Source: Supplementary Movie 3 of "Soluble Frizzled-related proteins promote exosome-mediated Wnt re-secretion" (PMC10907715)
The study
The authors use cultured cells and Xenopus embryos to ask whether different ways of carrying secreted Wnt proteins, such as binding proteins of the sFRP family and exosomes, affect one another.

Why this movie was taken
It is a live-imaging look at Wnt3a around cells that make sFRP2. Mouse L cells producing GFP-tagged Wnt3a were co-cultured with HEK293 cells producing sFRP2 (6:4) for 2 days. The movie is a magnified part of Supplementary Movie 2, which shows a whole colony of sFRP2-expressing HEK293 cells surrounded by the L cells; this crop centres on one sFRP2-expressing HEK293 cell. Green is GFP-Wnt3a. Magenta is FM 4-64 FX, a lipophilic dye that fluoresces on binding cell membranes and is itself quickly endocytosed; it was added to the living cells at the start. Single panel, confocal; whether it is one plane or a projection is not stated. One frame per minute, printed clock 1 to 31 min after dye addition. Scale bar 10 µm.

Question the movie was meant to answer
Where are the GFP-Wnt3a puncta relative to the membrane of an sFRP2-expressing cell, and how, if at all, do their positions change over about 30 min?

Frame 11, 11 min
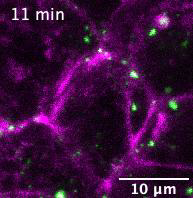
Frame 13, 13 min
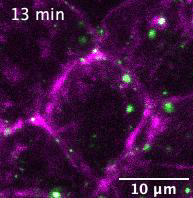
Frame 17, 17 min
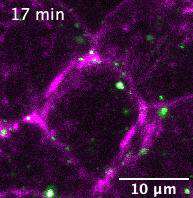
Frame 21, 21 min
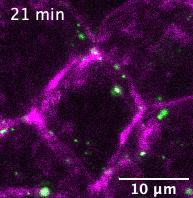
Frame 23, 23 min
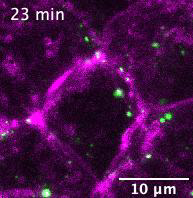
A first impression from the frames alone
The cluster appears to enter after the membrane is dyed, yet shows no FM 4-64 FX ring. Seen: the cluster separates from a dyed border between about 11 and 17 min and then sits in dark interior. No dye halo appears around it, and its membrane-channel signal is much as it was at 1 min. Known: FM dyes in the outer leaflet are carried into endosomes formed from that membrane, so a vesicle about 1 µm across pinched off here should carry dye. Rounded dye bodies of similar size are resolved elsewhere in this cell at 24-27 min, so a ring should be detectable. Inference: the cluster may have come from a dye-poor membrane patch, been internalised before dye arrived and moved within the cell, lie in a dye-excluded cleft or neighbour fold, or have its dye masked by clipped pixels. The missing ring is evidence against simple uptake during the movie, and the notes did not use it that way.

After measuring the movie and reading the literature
Wnt cluster leaves border without dye ring
One bright Wnt3a cluster moves about 2 µm away from a dyed cell border with no ring of membrane dye and no clear gain in dye, which argues against a large dyed vesicle but not against a small one, and shifting focus and a second membrane leave it open whether the cluster entered the cell.

A Wnt3a cluster seems to leave a dyed cell border and enter the cell without a dye ring. Does that count against uptake? The tests that would decide it (z-stack, surface quencher, GFP-only control, raw channels) are missing, and all evidence is one cluster in one recording.

The observation holds. The cluster lies on the border until about 15 min, then stands mostly 1.6-2.3 µm from it, and moves about 2 µm relative to neighbouring junctions, so field drift is not the cause. On the interior side the membrane channel falls steadily to background by 4 pixels, while dye bodies about 1 µm across, one hollow, are visible elsewhere. Its net red shows no significant trend over 31 frames (Spearman 0.20, p = 0.29), although the colony's membrane signal about doubles. A temporary rise occurs at 17-22 min.

The inference holds in part. With the cluster's own brightness and width, simulated half-resolution colour encoding still makes a strongly dyed ring of 3-4 pixels a clearly wider spot than seen, so a large, strongly dyed vesicle is unlikely. A dyed body of 1 pixel radius gives a filled core with no ring, and reported Wnt3a-triggered vesicles in HEK293 cells average 99 nm (PMC6736968). Uptake in a small body therefore remains possible.

Whether the core carries dye is an even bet. At 17-22 min, 0 of 7 off-membrane puncta similar in green reach its red, and 2 of 19 do when membrane-associated ones are included. But it was already redder than all 14 similar puncta at 1-3 min, red tracks green in the producing cells, and green is clipped.

Position is also open. In frames 8-12 a second dyed membrane ends at the cluster and encloses a triangular space; it fades just before the separation, and other puncta vanish and return as though focus shifts. A sloping or overlapped membrane is my leading account (about 40%), then uptake in a small body (30%) and entry before dye arrived (20%). Against the leading account, the cluster never rejoins the border.

The source paper shows this cluster in Fig. 2g as endocytosis, with no ring visible, and does not measure its dye. Its XZ evidence comes from another, fixed colony, where a punctum scored as inside is also pure green. Movie 2 is the same recording and Movie 1 lacks dye.

What is left is a caution about one published example: it does not by itself prove entry, and the missing ring does not disprove it.

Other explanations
Probabilities are exclusive and include the 40% above.
1. Sloping membrane, neighbour fold or cleft, about 40%. For: second membrane line (frames 8-12); a second punctum between the two lines at 9-11 later looks 'inside'; one upper-right punctum's brightness correlates with stage x drift (0.64), suggesting focus change. Against: the cluster stays bright throughout, moves about 2 µm relative to junctions, and does not rejoin the border when the focus-sensitive puncta return at 23-27 (nearest about 1.1 µm, frame 25).
2. Uptake during the movie in a body too small to show a ring, about 30%. For: border contact, then inward separation; compact red core. Against: no steady dye gain.
3. Internalised, or sealed in a pocket, before dye arrived, then moved, about 20%. For: no ring, no trend. Against: on the border line until about frame 15; already redder than 14 of 14 similar puncta in net R at 1-3 min, though that could be bleed-through.
4. Uptake from a dye-poor membrane patch, about 5%. For: no ring, no trend. Against: the border at the cluster is dyed by frames 9-14.
5. Other, about 5%.
Cross-cutting: all the core red may be GFP bleed-through or chroma leakage. For: red tracks green in L cells; no trend. Against: 0 of 7 off-membrane puncta similar in green reach it; simulated bleed-through of 0.2-0.3 without dye gives net R 46-79, against 138 seen.

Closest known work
PMC6736968 (opened): nearest. Wnt3a raises FM 4-64 uptake in HEK293 cells; Wnt3a-triggered vesicles average 99 nm. Same cell line and dye; no labelled Wnt, no sFRP2. It explains why a newly formed vesicle need show no ring.
PMC10907715 (source, opened): same cluster presented as uptake; dye not measured.
PMC4163645 (opened): zebrafish Wnt8 clusters; only fragments internalised, the main part stays at the membrane. No FM dye in the passages read.
PMC5719454 (opened): Wnt8 with heparan sulfate clusters internalised in Xenopus; no FM test in the passages read.
PMC3751737 (opened): FM 4-64FX labels deep surface-connected compartments in macrophages, so an interior-looking dyed body may still be open to the surface.
Left as new: only the measurement on this one cluster (no large dyed shell, no significant red trend).

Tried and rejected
My first draft said the missing ring was purely a resolution and encoding limit and that the cluster was probably dyed. Checks went against both: a strongly dyed ring of 3-4 px should have widened the spot, and net red has no significant trend over 31 frames. The first simulation (amplitude 450, sigma 2.3) used a brighter, narrower spot than measured and was replaced. 'Twice a matched control' rested on one punctum and was replaced by counts (0 of 7 off-membrane; 2 of 19 overall). In a check the cluster dropped out of the automatic list at 17-22; it was measured directly in a check. Automatic detection of dye bodies (360 peaks) mostly found border membrane; only the pair seen directly was used. A tracker for the second punctum locked onto other objects before frame 23 and those values were dropped. Drift as sole cause was rejected.

